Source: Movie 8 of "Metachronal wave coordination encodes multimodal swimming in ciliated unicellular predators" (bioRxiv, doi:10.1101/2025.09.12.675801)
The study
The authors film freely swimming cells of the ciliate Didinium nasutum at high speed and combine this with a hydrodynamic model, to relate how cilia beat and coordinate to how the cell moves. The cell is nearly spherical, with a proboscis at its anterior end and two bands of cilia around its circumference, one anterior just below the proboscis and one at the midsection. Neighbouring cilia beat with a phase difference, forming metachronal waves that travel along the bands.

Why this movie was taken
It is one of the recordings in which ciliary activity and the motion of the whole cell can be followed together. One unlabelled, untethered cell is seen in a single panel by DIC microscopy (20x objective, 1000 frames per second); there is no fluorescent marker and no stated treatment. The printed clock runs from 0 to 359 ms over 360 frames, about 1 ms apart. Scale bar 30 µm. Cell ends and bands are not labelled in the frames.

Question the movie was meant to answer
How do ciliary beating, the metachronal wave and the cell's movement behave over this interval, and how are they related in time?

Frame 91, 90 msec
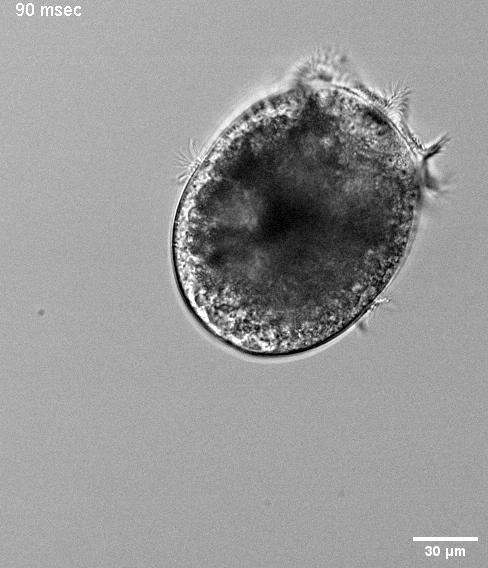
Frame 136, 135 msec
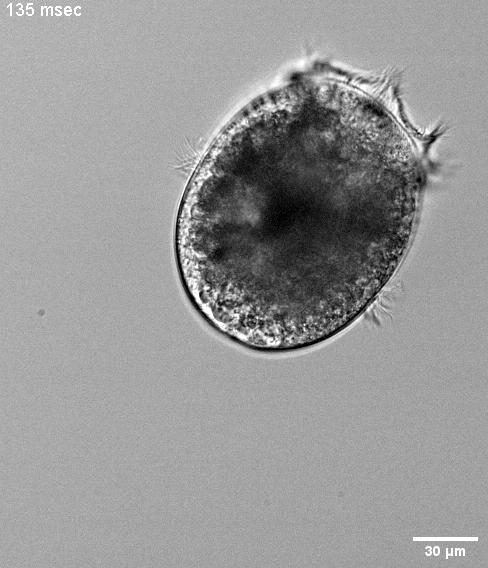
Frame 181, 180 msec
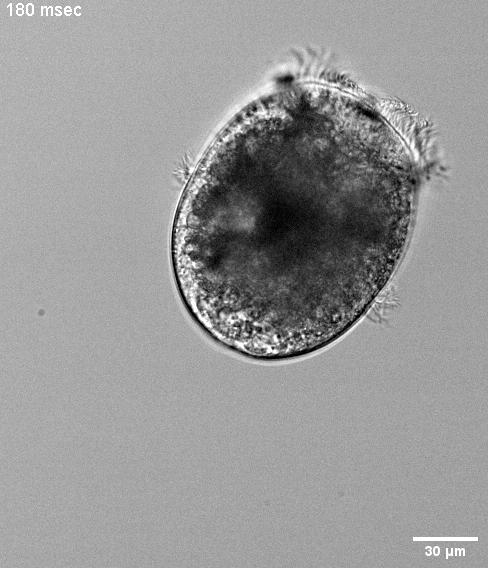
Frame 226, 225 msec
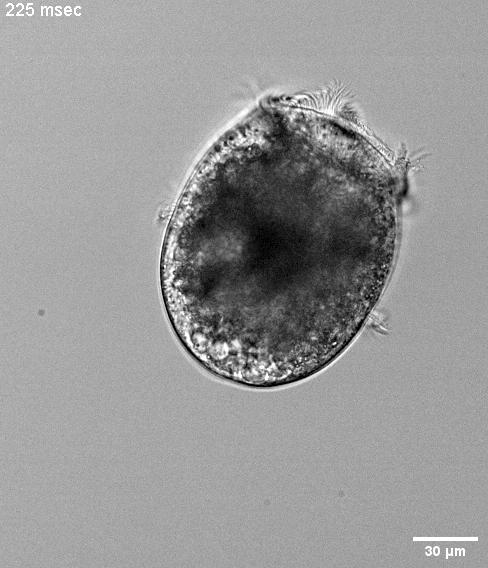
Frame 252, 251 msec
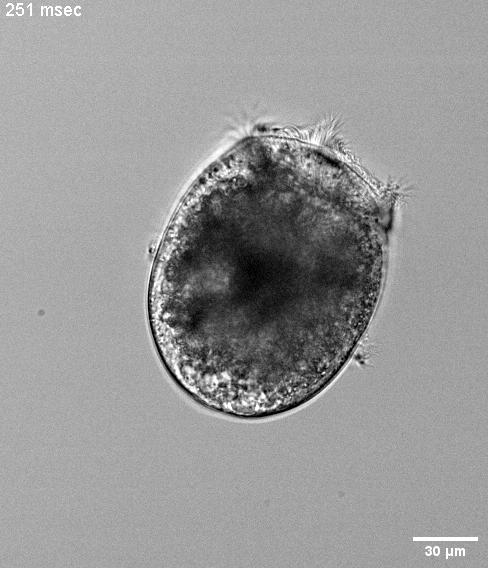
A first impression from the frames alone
The metachronal wave does not turn round smoothly: it stalls, merges into one leaning layer, then restarts in the opposite direction. Seen: fans cross the front in one direction until about 123 ms, and long bundles then bridge the gaps between them (about 123-143 ms). By about 153 ms the separate fans are replaced by a continuous canopy of leaning cilia. A comb of separate cilia rises at mid-front near 164-174 ms, and later fans travel the other way. Inference: phase differences along this arc largely vanish for 10-20 ms, as if the band is reset to a near-common phase and the wave rebuilt. This differs from a gradual rotation of stroke and wave direction. Because the new array rises at mid-front and not at a shoulder, the restart may begin locally. The background mentions phase-lagged waves but no synchronous intermediate.

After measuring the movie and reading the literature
Reversing ciliary wave stalls, collapses, restarts in patches
In one filmed reversal of this single-celled hunter, the ripple in its front band of cilia stalled, sank for about 10 ms into a low leaning layer, and restarted in the opposite direction at different places and times, without the whole visible arc falling into step.

The evidence is one reversal in one cell, one focal plane, and about 79 um of one band. No other opened movie records a real reversal (0 of 3), so repetition could not be tested.

Didinium reverses by changing the direction in which its cilia push, and its ripple of beating (the metachronal wave) must change direction too. I unrolled the anterior arc into a cell-fixed kymograph. For 115 ms fans move left to right, about 26 um apart, every 40 ms. Then they slow. One fan mid-arc and one on the right stand almost still with low cilia between them. The mid fan folds at about 152 ms, the right at about 160-165 ms. A low leaning layer covers most of the arc, its height more even than in any earlier or later frame for about 9 ms, although the strictest threshold leaves only 160 ms in the interval. New fronts moving the other way then start with free ends at about 35 um (161 ms) and 68 um (173 ms). The new wave is longer and faster-beating. Body motion stops at about 125-130 ms, and strong backward swimming follows the new wave.

The first reader's description is therefore right. The inference is partly right. Across the whole arc there is no common phase: the order parameter is at most 0.30, against 0.21-0.28 in ordinary beating and 1.00 for synthetic synchrony. Locally the case is better: in 3 of 6 windows of 25 um, coherence in the transition exceeds anything before or after, though by small margins over the later wave. Low-lying cilia at 28-52 um also peak within 138-152 ms. These results speak against a purely staggered account.

I withdraw one claim. A patch at 46-49 um looked as if it skipped an erect phase, but closer to the membrane it shows a weak cycle. Beating there was reduced, not absent. Nor does the arc as a whole halt. Cilia running their cycle backwards remains possible for part of the arc. Cause and coupling are untested.

The source paper already plots this event in Fig. 4B and reports the halt, pause, progressive restart and local initiation; Fig. S6 shows new crests beside an uncoordinated region. Fig. 5 gives trajectories only. Staggered reversal is known in Paramecium and phase defects in Volvox. What I did not find described is the fading of old fronts through a low, partly synchronous layer: a modest refinement resting on one event.

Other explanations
1. Common-phase reset (first reader). Whole arc: against. Order parameter over 63 um is at most 0.30 in transition, barely above 0.21 before and 0.28 after; the same code gives 1.00 on a synthetic 25 ms synchronous interval. Likelihood 0.1. Locally: partly for. In 25-um windows the transition maximum exceeds both before and after at 3 of 6 centres: 29 um (0.69 v 0.61, 0.62), 38 um (0.72 v 0.45, 0.61), 56 um (0.71 v 0.22, 0.68); not at 20, 47 or 65 um. Margins over the after-state are small. Likelihood of local near-synchrony 0.4; it is compatible with the best explanation.
2. Smooth, uninterrupted sign change of one phase field. For: arc-mean gradient crosses zero smoothly at about 148 ms; low-amplitude cycles persist at 46-49 um. Against: free front ends and singularities. Likelihood 0.15.
3. Playback: cilia run their cycle backwards and fronts retrace. For: both fans slip back; the right fan nearly meets the new front at lower height; the paper says fronts pause and resume. Against: fans fade, new fronts start displaced and 9-13 ms later, wavelength changes 26 to 41 um. Likelihood 0.25 for at least part of the arc.
4. Global halt. Against: whole-arc motion falls only to 0.75 of the earlier mean at 137 ms (earlier minimum 0.78) and is 1.0-1.2 in the canopy. Local slowing is real.
5. Focus or drift artefact. Against: membrane and cilia stay sharp and body size is steady. Out-of-plane lean may still lower apparent height. Likelihood 0.05.

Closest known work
Nearest: source preprint 10.1101/2025.09.12.675801 (opened in passages). Same event, pause, progressive local restart. Left over: old fronts fade rather than visibly turn, through a low canopy with partial local synchrony, in 1 event.
PMC9946239 (opened in passages): Paramecium; posterior cilia revert about 26 ms after anterior ones in 9 cells, confirming Parducz. Same: staggered reversal within one cell. Differs: flow imaging at 30 Hz, wavefronts not resolved.
PMC4528573 (opened in passages): Volvox metachronal waves interrupted by phase defects with partial synchrony. Differs: multicellular alga, no stroke reversal.
PMC7017328 (opened in passages): Stentor band; waves can be stopped by cutting, coordination rebuilt in regeneration. Differs: no filmed wave reversal.
PMC6097603 (not opened, abstract opening): phase defects in model cilia.
Leads not opened: Parducz 1967 and Machemer 1969 (cited in PMC9946239) may already describe transitional loss of metachrony.

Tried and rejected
Skipped erect phase at 40-58 um: withdrawn; depends on height, and peaks are also seen near 160 ms at 55-58 um. Erect fraction: 0.01 at 160 ms but 0.00 also at 172 and 212 ms, not specific. Lean alignment: 0.88-0.93 in the canopy but 0.93 also at 198 ms. Height SD: weak at the strictest threshold. Whole-arc halt: not found. Whole-arc synchrony: not found. Medial band: viewed only, not quantified. Greedy front tracking is unreliable where signal is weak; front ends were read from kymographs.

